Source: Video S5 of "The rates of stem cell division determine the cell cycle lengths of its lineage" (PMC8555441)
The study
The authors estimate the cell-cycle lengths of germline stem cells and their transit-amplifying progeny (gonialblast, 2-, 4- and 8-cell cysts) from cell counts in fixed testes, combined with a few live measurements, including M-phase duration.

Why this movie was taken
It is one of a set, one per germline stage, filmed to time M-phase in the control reporter background; this one is for 8-cell spermatogonia. A testis from a 4-day-old adult was imaged ex vivo by confocal microscopy. Genotype: nosGal4vp16>UAS-histone-RFP; jupiter-GFP. Red: histone-RFP, nuclei of germline cells. Green: Jupiter-GFP, microtubules, including spindles. Single panel. Asterisk: hub (stem cell niche). Arrowheads: centrosomes. Yellow circles, where drawn: nuclei whose size is being followed. The stated imaging interval is 5-6 min; the printed clock, apparently h:min, runs from 00:00 to 01:09. Scale bar 10 µm.

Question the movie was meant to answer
How do the microtubules and nuclei of the marked germline cells change over time, and when, if at all, can the start and end of M-phase be recognised?

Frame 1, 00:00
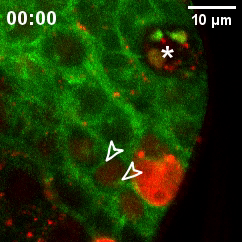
At the tip of the testis, germline stem cells around the hub produce gonialblasts, which divide four times with incomplete cytokinesis. Sister spermatogonia therefore stay joined by ring canals and a fusome, wrapped in two somatic cyst cells, and usually enter mitosis nearly together. The 8-cell stage is the last before these cells become 16 spermatocytes. Jupiter-GFP binds microtubules and histone-RFP marks germline chromatin, so the movie can test when a cytoplasmic array becomes a spindle and when that spindle is dismantled, the two limits of M-phase.

The marked spermatogonium, some distance from the hub, is still in interphase, probably G2. Its nucleus is a smooth oval with weak, even histone signal and no condensed chromosomes, and it largely excludes Jupiter, suggesting an intact nuclear envelope. Jupiter is only faintly concentrated at the two marked centrosomes beside the nucleus, with no strong asters or spindle. The centrosomes are already apart, but that alone does not show mitotic entry, since in fly male germ cells they can separate well beforehand. Nearby nuclei with similar histone signal may be cyst sisters, though one optical plane cannot prove it. The large, intensely histone-RFP-positive body next door is possibly dying germ cells, a common fate of spermatogonia.

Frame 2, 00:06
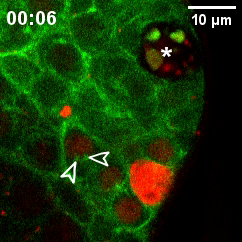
The spermatogonia are still in interphase, and nothing yet marks the start of M-phase. The arrowheads now point to a neighbouring nucleus, so the pair of centrosomes here should not be read as the first pair moving. In this cell, two small Jupiter foci lie close together on one side of the nucleus, about 2-3 µm apart. The first cell keeps a Jupiter focus at its nuclear edge, somewhat clearer than before, which could be early microtubule nucleation by a maturing centrosome or simply a better focal plane.

Four nuclei in this group now show similar, even histone-RFP and exclude Jupiter, so their chromatin is uncondensed and their envelopes are probably intact. Their shared state fits sisters of one cyst, probably in G2, with centrosomes at different separations. They look rounder and slightly brighter, but the surrounding cells changed too, so a focal shift explains this better than nuclear growth. The intensely histone-positive body persists without dividing.

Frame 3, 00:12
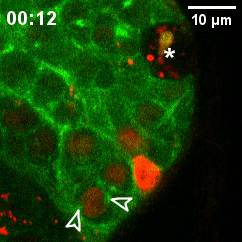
The spermatogonia are still before spindle assembly, but the cell now marked has its centrosomes on roughly opposite sides of the nucleus, about 6-7 µm apart, a bipolar arrangement from which a spindle could form. The arrowheads have moved to another nucleus and the focal plane has shifted, so this wide spacing next to the close pair at 00:06 does not measure how fast one pair separated.

The marked nucleus is indented beside one Jupiter focus. Centrosomal microtubules and their motors may be pressing on the envelope, as they do in late G2 or prophase of other cells, though two overlapping nuclei or an oblique section could look the same. Its histone-RFP is still diffuse, without recognisable chromosomes, and no microtubules cross it as a spindle. Several nuclei show slightly more Jupiter signal inside than before, but their outlines persist, so out-of-focus cytoplasm explains this as well as a leaking envelope. The start of M-phase cannot yet be called.

Near the hub, a compact Jupiter body about 3 µm long has come into view beside two round nuclei with faint histone-RFP. It is probably a leftover central spindle between two germline daughters that divided earlier, unrelated to the marked cyst.

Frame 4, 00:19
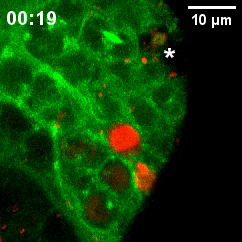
The marked-group spermatogonia still have no spindles, but one appears to be nearing mitosis. The previously indented nucleus now curves around a stronger Jupiter focus seated in its notch. This favours a maturing centrosome and its microtubules pressing into the envelope over two overlapping nuclei, probably in late G2 or early prophase. Its chromatin is not recognisably condensed. A neighbouring nucleus is round and excludes Jupiter; another looks patchy, but may only be grazed by a shifted focal plane.

Near the hub, the Jupiter body first seen at 00:12 now appears as a spindle-shaped bundle about 4 µm long, still between two dark, rounded nuclei. Those nuclei look histone-negative here, but all weak histone signal is dimmer in this frame, and if they are the two seen at 00:12 they carry faint histone-RFP. A late central spindle between germline daughters therefore fits better than a small metaphase spindle or a somatic cyst stem cell. It does not time this cyst.

A second round, intensely histone-positive body has come into view, probably another dying germ cell. The nucleus seen there at 00:12 may have been its out-of-focus edge, so I would not count it as a cyst sister.

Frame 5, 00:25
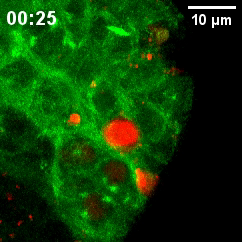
The cyst appears to be moving toward mitosis together, its centrosomes gaining microtubules before any spindle forms. Distinct Jupiter foci now lie beside at least three similar, weakly histone-positive nuclei, where 00:19 showed one strong focus. Near-synchronous strengthening would fit sisters sharing cell-cycle regulators through ring canals, with centrosomes recruiting more γ-tubulin in late G2 or prophase. The plane has shifted, though, so some foci may simply have come into view.

The previously notched nucleus now has foci on roughly opposite sides, about 6 µm apart, and its notch is shallower. The upper nucleus has a focus over its centre, probably a centrosome above or below it or in an envelope fold. Jupiter still stays largely outside the nuclei and histone-RFP remains diffuse, so M-phase onset cannot be called.

Near the hub, the Jupiter bundle persists between two dark areas at about the same length but thinner, slightly favouring a late central spindle.

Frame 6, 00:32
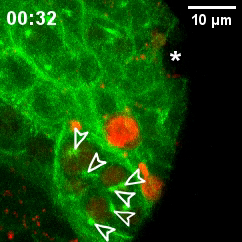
Three spermatogonia in the cyst now each have a marked centrosome pair, and their microtubules are becoming organised around the poles together, as expected of sisters approaching mitosis in near-synchrony. The Jupiter foci have become short streaks and small asters against the nuclear surfaces, probably because maturing centrosomes nucleate more microtubules. The shape is the better evidence, since Jupiter is about a fifth brighter across the whole tissue in this frame. Spacing differs: about 5 µm across the upper and the lowest nucleus, but only 2.5 µm along one side of the middle nucleus. That could mean incomplete separation or a pair viewed obliquely.

The upper nucleus looks notched under its aster, so the focus that lay over its centre at 00:25 may have been in an envelope fold. A further faint nucleus has appeared just below it, however, so overlapping sisters could also make this outline. All the nuclei still largely exclude Jupiter and keep diffuse histone-RFP, which fits late G2 or early prophase; M-phase onset still cannot be called.

Near the hub, the Jupiter bundle is shorter and dimmer, and faint histone-RFP is again visible in both flanking nuclei, as at 00:12, supporting a late central spindle between germline daughters.

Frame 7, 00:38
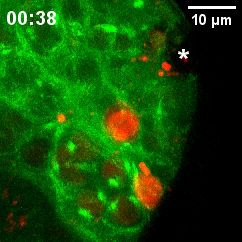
The cyst has moved further toward division as a group: its centrosomes now carry dense, compact microtubule asters, probably because Polo and Aurora A activity is enlarging the pericentriolar material and its γ-tubulin. Jupiter foci are brighter beside all three previously marked nuclei and a fourth, clearer nucleus at the cyst's lower edge. Their bright area has about doubled while cytoplasmic Jupiter is nearly unchanged, so focus alone is an unlikely cause.

The middle spermatogonium has a strong focus below its nucleus. Streaks about 4-5 µm away, on the side facing the histone-rich body, could be its second pole, but some run along the cyst's edge and may instead be microtubules of an enclosing cyst cell. The upper histone-RFP now forms two lobes parted by a cleft with an aster in it, either one folded nucleus or two overlapping sisters. All nuclei keep diffuse histone-RFP and recognisable outlines, with no spindle between the poles: this looks like late G2 to prophase, a plausible approach to M-phase but not envelope breakdown.

Near the hub, the Jupiter bundle is long and bright again, so its dimming at 00:32 was probably focal rather than disassembly.

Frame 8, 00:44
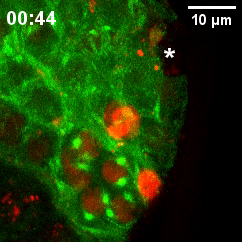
The cyst is now most likely in prophase, its cells shifting microtubules from the interphase network into centrosomal asters. At least four nuclei have Jupiter foci beside them that are brighter and rounder than at 00:38, while the cytoplasm around the nuclei looks darker. Rising Cdk1 activity would do this by making cytoplasmic microtubules turn over faster as centrosomes nucleate more. Focus contributes, since the tissue has drifted and histone-RFP also looks clearer.

The middle spermatogonium now shows two matched asters about 4 µm apart on one flank of its nucleus, a firmer pair than the streaks I tentatively paired at 00:38. The two lower cells have pairs about 5 µm apart. Upper histone-RFP lobes still curve around their asters, as one folded nucleus or overlapping sisters.

Nuclei still exclude Jupiter, without distinct chromosomes or a spindle, so envelope breakdown has not visibly occurred.

The larger histone-rich body now looks lobed, consistent with clumped chromatin in dying germ cells.

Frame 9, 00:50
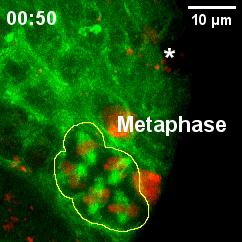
The cyst has entered M-phase: at least five outlined spermatogonia have crossed from prophase to spindle stage together. Jupiter, confined to paired asters at 00:44, now forms four clear bipolar spindles about 6-7 µm long through the former nuclear space; the fifth cell shows one bright pole with fibres fanning toward its chromosomes, its other pole faint, probably because the spindle is tilted. The smooth nuclei have become compact histone-RFP bars or paired masses across the spindle middles. Those masses flank the spindle axis rather than lying toward its poles, so they fit chromosomes at a metaphase plate, as labelled, rather than anaphase; the less orderly middle-right cell could be in late prometaphase.

Loss of the nuclear barrier and spindle assembly therefore fall within this roughly 6-minute gap, probably as Cdk1 activity rose and microtubules captured kinetochores. The shared timing supports cytoplasmic coupling through ring canals. Other sisters probably lie outside this plane.

The upper lobes I treated as possibly one folded nucleus now occupy two separate spindles, so they were overlapping sisters. The intensely histone-positive bodies form no spindle, consistent with dying cells.

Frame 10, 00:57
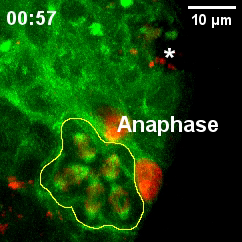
The sister spermatogonia have passed together from metaphase into anaphase, so the cyst has committed to chromosome segregation. In all five spindles in view, histone-RFP no longer lies as a bar across the middle but is drawn out along the spindle axis toward poles capped by Jupiter. Most probably APC/C-Cdc20 activated separase, which cleaved cohesin, and shortening kinetochore fibres are pulling the chromatids apart.

Segregation is incomplete. Chromatin still spans much of the pole-to-pole distance, and in the lowest right cell it surrounds a Jupiter-containing core, which fits trailing chromosome arms around midzone microtubules. Jupiter pole foci are about 4-6.5 µm apart, against 4.5-5 µm at 00:50; one spindle has clearly lengthened and the others little, though tilt could hide some change. Chromosome-to-pole movement (anaphase A) therefore probably leads, with spindle elongation only beginning. No furrows or daughter nuclei are evident, so M-phase has not ended.

Anaphase onset in every visible sister within about 7 minutes extends the cyst's synchrony, plausibly through mitotic regulators shared across ring canals.

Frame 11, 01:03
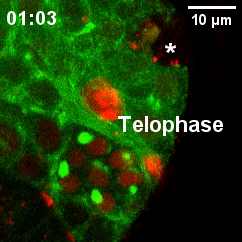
The cyst has finished segregating its chromosomes and is in telophase, with sisters leaving mitosis together. At least seven rounded nuclei, about 4 µm across, replace the five anaphase figures. Their histone-RFP is even and they mostly exclude Jupiter, so chromatin has probably decondensed inside re-forming envelopes as falling cyclin B/Cdk1 activity let phosphatases reverse mitotic phosphorylation.

The polar spindle arrays are gone. Jupiter is instead concentrated in very bright, compact bodies about 2-3 µm long beside several nuclei. These are most likely central spindles squeezed into midbody-like bundles by ingressing furrows. In these germ cells cytokinesis normally stops short, leaving ring canals; neither furrows nor canals are resolved here. Partner nuclei cannot all be matched, as some daughters lie outside the plane.

Envelope breakdown fell between 00:44 and 00:50, so M-phase, counting telophase, has lasted at least about 13 minutes. Its end is near, but midzone microtubules still persist.

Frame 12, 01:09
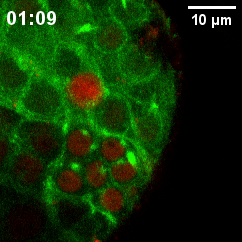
The daughters are leaving telophase for interphase: their nuclei are rebuilt, and most of the last spindle microtubules are gone from this plane. Six nuclei are round, with even histone-RFP and clear Jupiter exclusion. Their median diameter is about 4.7 µm against 4.1-4.3 µm at 01:03. Newly sealed envelopes importing protein as chromatin decondenses would cause such growth, but the ranges overlap and the plane has shifted, so it is only suggestive. Jupiter between the nuclei has also risen, from about 40% to nearly 60% of the level in surrounding tissue, as expected if an interphase network is regrowing.

Only one large, bright Jupiter body remains, about 3 µm long and no smaller than those at 01:03. Elsewhere there are smaller foci, some at nuclear edges, probably centrosomes or shrinking midbodies. Midzone microtubules are probably disassembling out of step between sisters, but some bodies may simply lie out of plane.

The end of M-phase depends on its marker: nuclear re-formation gives about 7-19 minutes from envelope breakdown, while including telophase gives roughly 13-25. If this was an 8-cell cyst, these daughters are new spermatocytes, entering premeiotic S phase, which neither marker reports.

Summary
Spermatogonia divide as a connected group: sisters share cytoplasm through ring canals, which probably lets Cdk1 activity rise and fall in near-synchrony. From 00:00 to about 00:19 the cells looked interphase, with smooth nuclei, diffuse histone-RFP and mostly weak Jupiter foci at centrosomes. Between 00:25 and 00:44 the centrosomes built dense asters against nuclei that still excluded Jupiter, most likely late G2 to prophase; the brightest Jupiter area doubled at each of the last two steps, and cytoplasmic Jupiter fell at 00:44. By 00:50 at least five sisters had spindles with chromosomes across the middle, so the nuclear barrier had been lost since 00:44. Chromatin was drawn toward the poles at 00:57, and by 01:03 rounded daughter nuclei lay beside bright Jupiter bodies, probably compacted central spindles. At 01:09 the nuclei looked slightly larger, Jupiter between them was recovering and one large body remained in view, so interphase was returning. Ring canals, cyclins and kinases were not imaged; their roles come from other work. Focal drift hid some sisters and made individual centrosomes hard to follow.

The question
Partly answered. Microtubules move from a cytoplasmic network into asters (00:25-00:44), spindles (00:50-00:57) and midzone remnants (01:03-01:09), while nuclei lose and then regain smooth outlines. Spindle-stage entry is clear, between 00:44 and 00:50. Prophase onset is gradual and cannot be dated, because chromosome condensation is not resolved. Nuclear re-formation falls between 00:57 and 01:03, giving 7-19 minutes from envelope breakdown. Including telophase gives at least 13 minutes, and about 25 if it ended by 01:09, which the remaining body leaves uncertain; counting prophase lengthens both. Five synchronous mitotic figures in one outlined group favour an 8-cell over a 4-cell cyst.

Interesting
First, a bright Jupiter body near the hub recurs from 00:12 to 01:09, though it is not clear at 00:44 and changes shape, whereas most of the cyst's midzone bodies shrink or leave view within about 6 minutes. In another movie of this set, a cell dividing beside the hub keeps such a body for about 30 minutes after mitosis. Stem cell daughters may keep intercellular microtubules longer, in line with their paused cytokinesis, in which an F-actin ring delays abscission (PMC11190578). Confidence is moderate that such bodies persist near the hub, low that this is one continuous body. Z-stacks with midbody, ring-canal and stem cell markers would test it.

Second, one nucleus is indented beside a Jupiter focus from 00:12 to 00:25, well before envelope breakdown. Microtubule motors may pull or push the envelope and help it rupture. The notch is fairly secure there, but the upper 'folded' nucleus of 00:38-00:44 was two overlapping sisters, so how general it is remains unknown, and the force is a guess. Live lamin imaging with dynein knockdown or laser ablation of the aster would test it.

Third, the intensely histone-positive bodies form no spindles beside a dividing cyst, and one persists to 01:09. They may be dying germ cells. Cyst cells are known to engulf and acidify spermatogonia, whose chromatin merges into one bundle and degrades over 2-4 hours (PMC9205596), so persistence through this movie is expected. Confidence is moderate for death, low for clearance. Lysotracker, TUNEL and a cyst-cell membrane marker would test this.

